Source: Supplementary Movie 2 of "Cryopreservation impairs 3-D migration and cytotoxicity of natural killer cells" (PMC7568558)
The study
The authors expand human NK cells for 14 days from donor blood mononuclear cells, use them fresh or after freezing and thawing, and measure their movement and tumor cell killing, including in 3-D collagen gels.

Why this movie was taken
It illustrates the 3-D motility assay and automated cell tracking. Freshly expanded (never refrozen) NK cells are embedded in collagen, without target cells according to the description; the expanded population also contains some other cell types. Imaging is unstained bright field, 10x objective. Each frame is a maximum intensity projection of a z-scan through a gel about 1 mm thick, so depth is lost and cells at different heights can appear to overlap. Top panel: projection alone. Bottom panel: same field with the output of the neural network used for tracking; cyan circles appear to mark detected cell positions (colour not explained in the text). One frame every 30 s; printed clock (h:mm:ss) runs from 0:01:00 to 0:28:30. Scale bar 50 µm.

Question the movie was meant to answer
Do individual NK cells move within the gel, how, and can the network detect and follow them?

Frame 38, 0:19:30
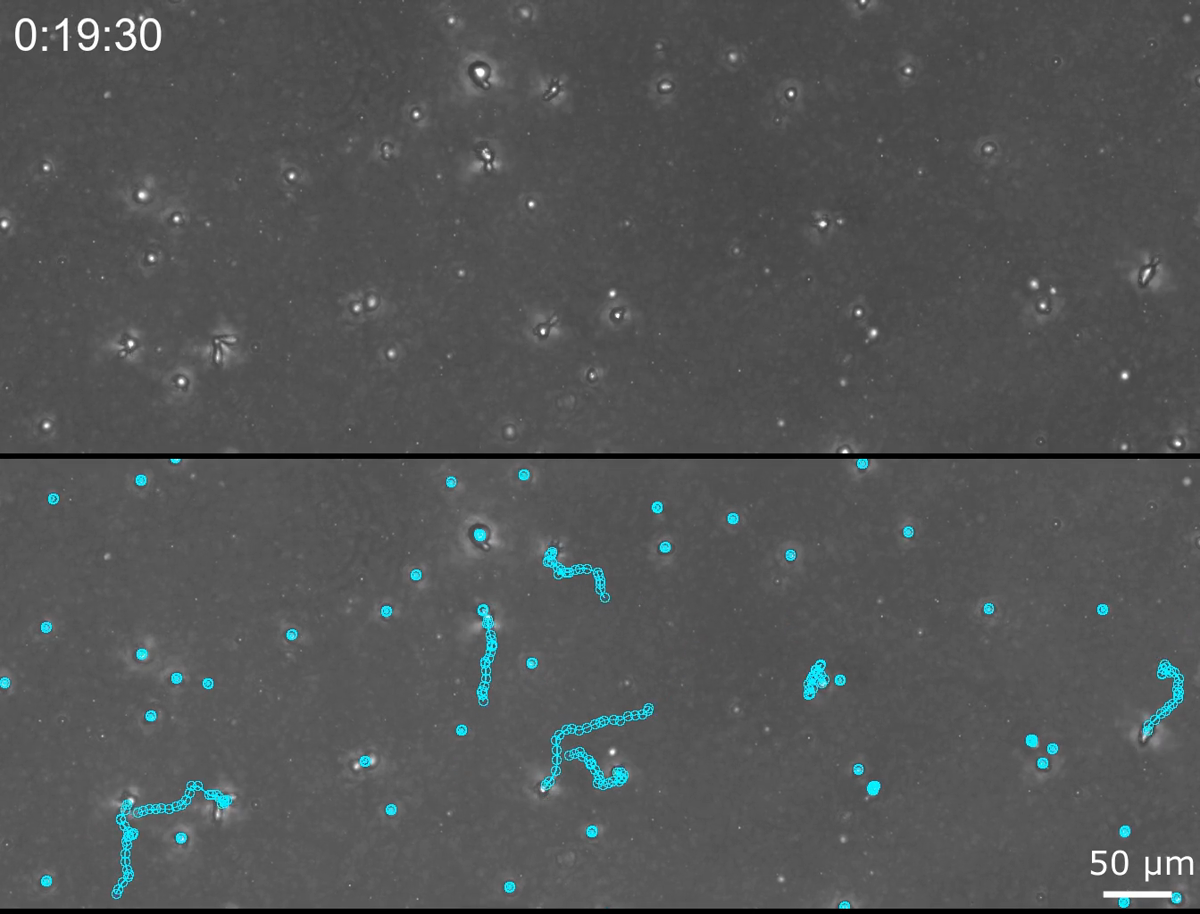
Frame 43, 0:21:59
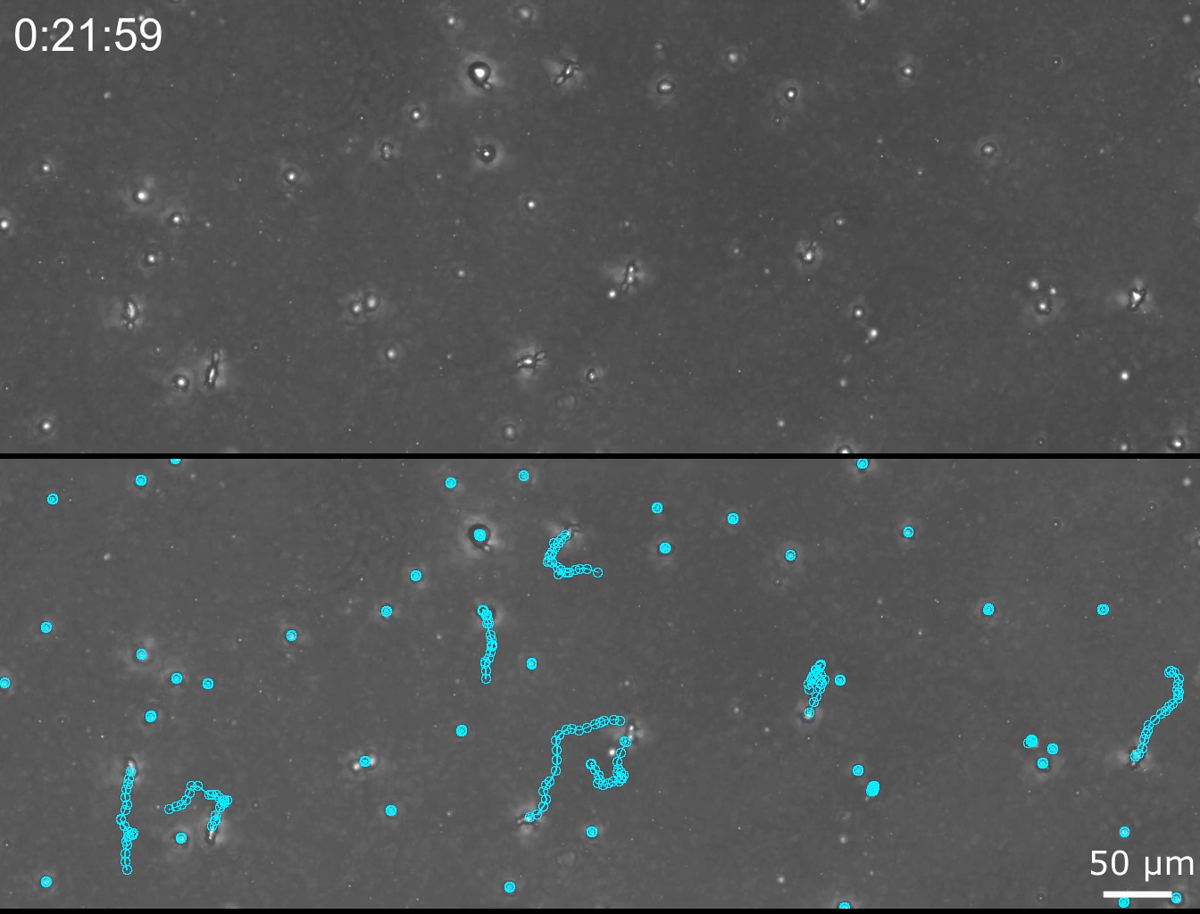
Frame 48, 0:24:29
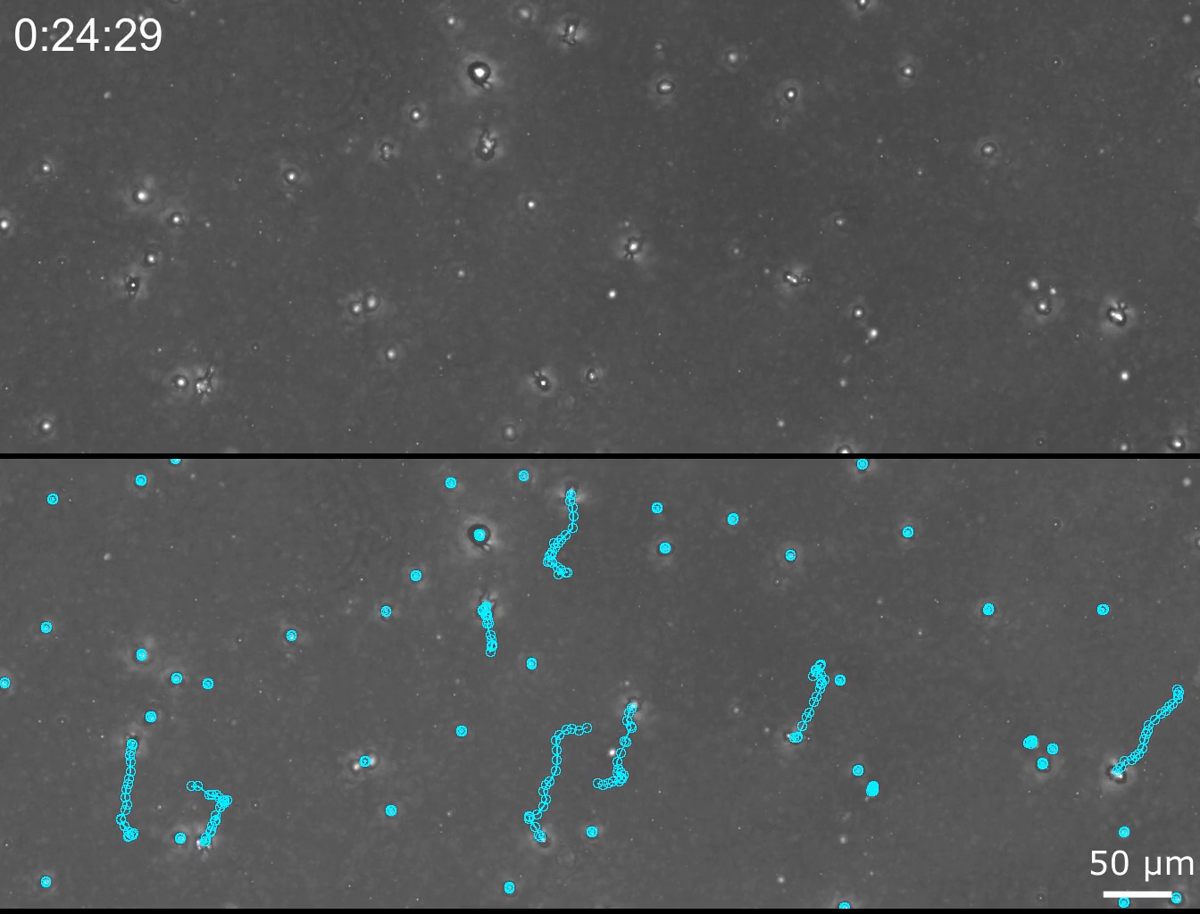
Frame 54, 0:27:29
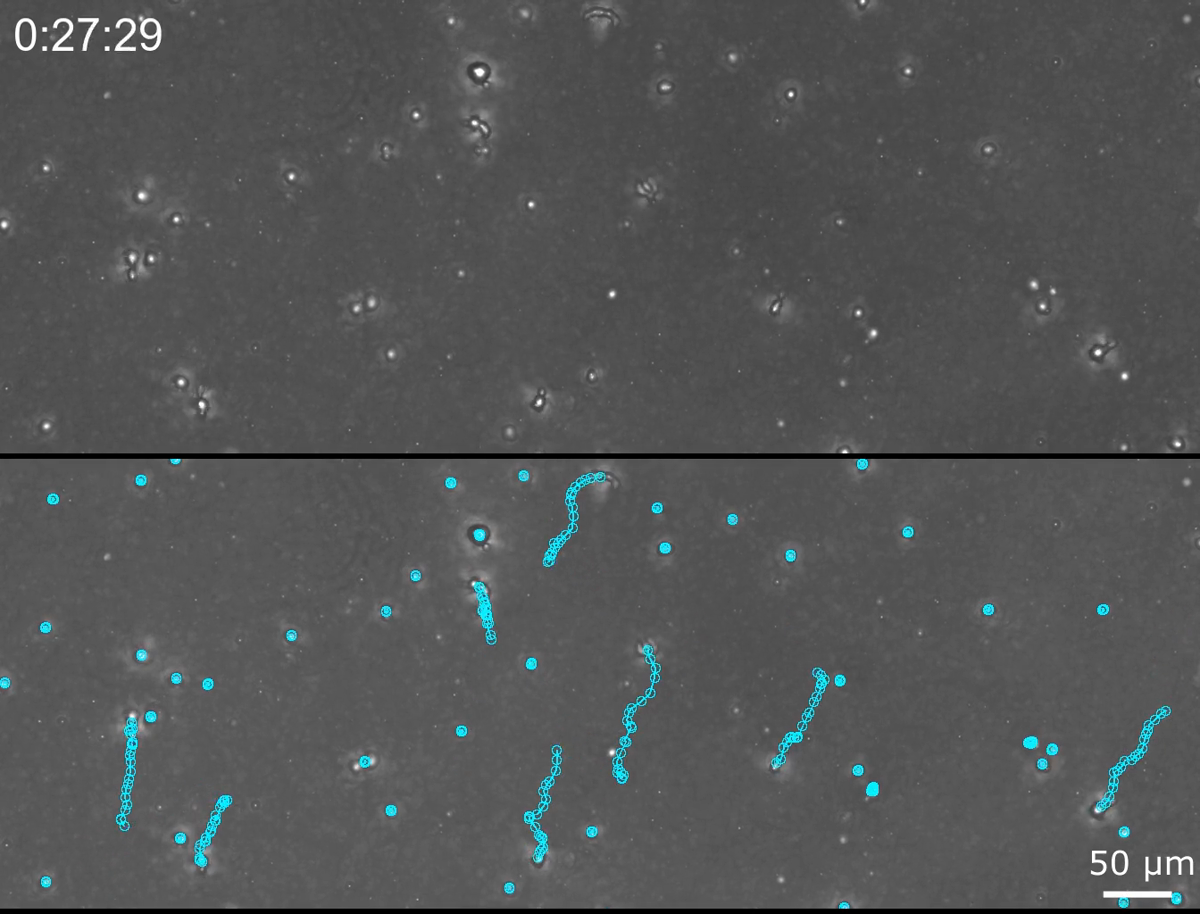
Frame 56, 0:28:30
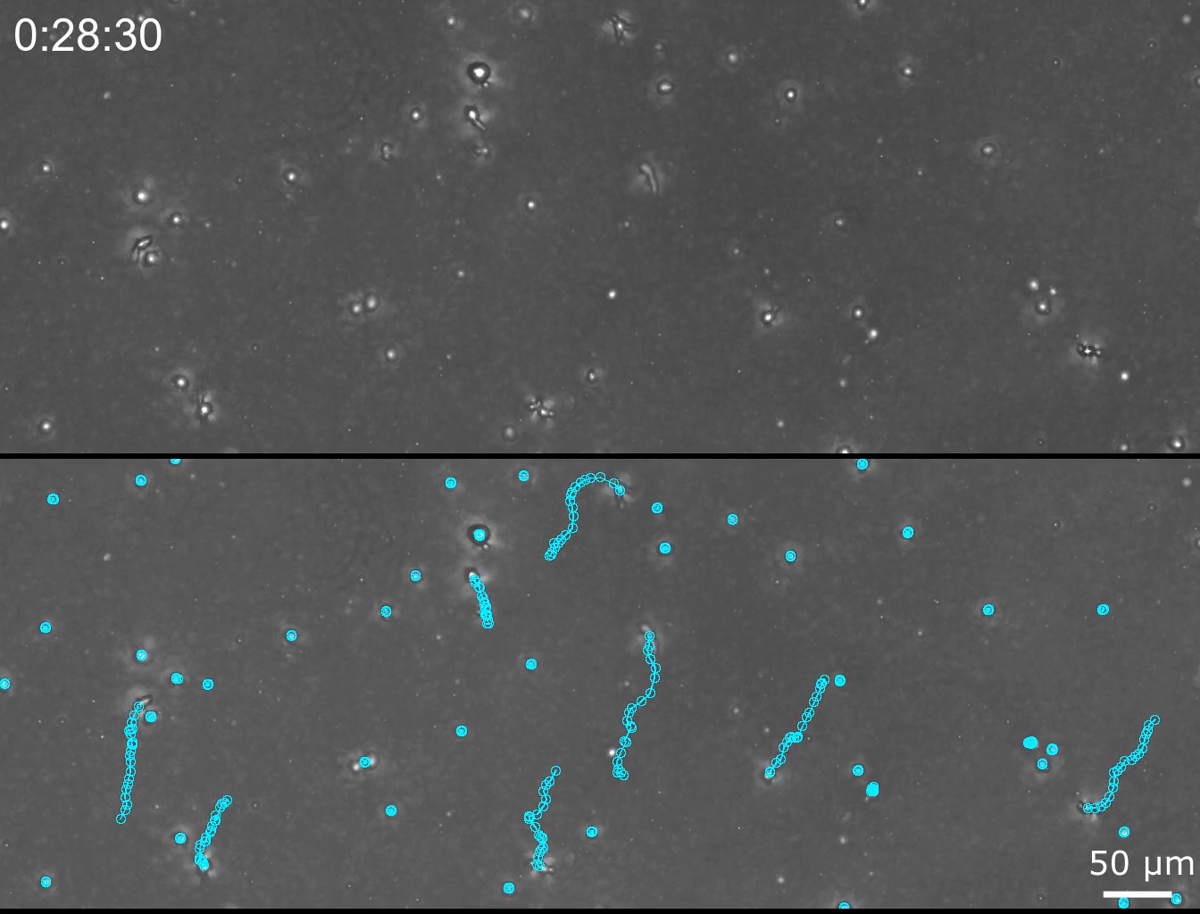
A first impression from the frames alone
Late in the movie, movers run in opposite directions along a similar axis, so the headings may be axially aligned rather than random. The notes call headings uncoordinated, which holds for direction but perhaps not for axis. At 0:28:30, my rough reading of net displacement puts all eight trails within about 12 degrees on one side to about 45 degrees on the other side of the field's long-trail axis. Four cells go one way (the cell left of the central group, latest arrival, former runner's neighbour, uppermost central cell). Four go the other way (former runner, rightmost central cell, edge cell, formerly forked cell), and opposite movers are neighbours. Earlier the axis was looser: around 0:08:00-0:16:00 the runner and the upper lower-left mover ran nearly perpendicular to it. Two-way motion on one axis argues against an attractant or drift. It is what contact guidance on aligned collagen would produce, as known for other leukocytes. Fibres are not visible here, the sample is eight cells, and I chose the window after seeing it.

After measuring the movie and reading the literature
Killer cells briefly share one line of travel
In the last ten minutes of one movie, eight of eight crawling human natural killer cells moved within about 35 degrees of one line, four each way, but with so few cells and a window picked afterwards this may be luck or a quirk of that gel, and a larger movie from the same study shows no shared line.

The test that would decide this, fibre direction in the same field, cannot be run on these files. What follows covers eight cells in one movie.

Natural killer cells in collagen normally wander: each holds a heading for minutes, then turns. The first reader noticed that late in this movie all eight movers seem to share one line, half going each way, and proposed guidance by aligned collagen.

The geometry is real. I recovered the eight tracks from the overlay. Over frames 38-56, 8 of 8 cells lie within 35 degrees of a line at 73 degrees, with axial order 0.79 and net direction 0.07. Four go up, four down. No single cell carries the result. Drift is under 2 px. The added claim that opposite movers are neighbours fails: 3 of 8.

Whether this means anything biologically is weaker. The window was chosen after seeing it; seeking the best window in randomly rotated tracks gives p = 0.026. Order falls to 0.16-0.22 in frames 19-37, and frames 1-38 alone are not significant. Two facts go against pure chance. Steps in frames 1-19 lean toward the axis adopted later, p = 0.015, fading to 0.06 when the middle is included. And eight-cell sets from Supplementary Movie 1, given a free choice of 10-min window, reach 0.79 in only 2.3% of draws.

That movie's fresh gel gave 1,432 ten-minute displacements with order 0.035, near the noise of 0.023. Simulated cells show that the tracker would have recovered order of 0.17 or more. Cell shapes there are slightly ordered, which I cannot explain. It is one different gel with target cells: a shared axis is not general to the assay, but this gel could still have been aligned.

The source figures and supplements I viewed report motile fraction, speed and persistence, not heading axes. Leukocyte guidance along collagen is established, while T cells in ordinary gels show no preferred direction. Collagen aligned by flow steers tumour invasion, so accidental alignment during gel casting is plausible (inference).

Verdict: a correct description of eight tracks, more likely (about 58%) coincidence than weak local fibre alignment (about 32%), which would be an ordinary mechanism in a new cell type.

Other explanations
1) Weak, field-specific collagen alignment (contact guidance): about 32%. For: two-way motion, early and late axes agree, rarity in Movie 1. Against: order lost mid-movie; no comparable order in Movie 1. Fibres unseen: background texture coherence 0.03-0.05 with a scale-dependent axis of 44-60 degrees, against 0.10 for injected 73-degree stripes at half the background contrast; a weak negative, since 10x bright-field projections do not resolve fibres.

2) Imaging or tracking artefact: about 7%. Against: drift under 2 px while net paths are 32-106 µm; detection rings about as tall as wide; drift gives one-way motion; the field shape favours long-side motion, yet the axis lies nearly across it. Open: motion in depth is lost in the projection.

3) Attractant or flow: about 1%. Polar order 0.07, four cells each way.

4) Cell-cell coordination: about 2%. Only 3 of 8 nearest neighbours are opposite, all over 100 µm apart in projection.

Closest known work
Nearest, PMC2276041 (opened): T cells in 3-D collagen orient parallel to one or a few dominant fibre strands; leukocyte contact guidance is cited as established; population paths in ordinary gels show no preferred direction. Same: lymphocytes in collagen and the proposed mechanism. Left as new: only that eight NK cells shared an axis for minutes in one field.

PMC8887745 (opened): collagen aligned by flow biases HeLa spheroid invasion along fibres; control without flow had fairly uniform fibres. Differs: spheroids, deliberate flow, fibres imaged.

PMC10557721 (opened): human T cells show no alignment to ICAM1 lanes unless septins are inhibited. Differs: 2-D lanes; speaks against easy guidance of amoeboid lymphocytes.

PMC6650390 (opened): NK cells in collagen alternate arrest, random and directed movement. Differs: no axial test in the passages read.

PMC8956187 (search abstract only): single cells align fibres and reinforce their own direction.

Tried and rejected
Opposite neighbours: rejected, 3 of 8. Fibre axis from background texture: inconclusive. Movie 1 fresh-cell elongation is slightly ordered (S 0.09-0.22, axis 88-109 degrees in five of six time bins, 157 in one) while displacements barely are (lag-1 S 0.02-0.04); unexplained, and a hint against complete isotropy. A simpler tracker gave Movie 1 S 0.055, axis 114. Squeezing x by 0.7 raised S only to 0.146; the simulation in a check is the better power test. Adding 36% aligned headings tests the statistic only. Movie 1 bin 26-38 px had no excess and was discarded. The cryopreserved panel had 232 displacements, S 0.011, too few cells per window to matter.

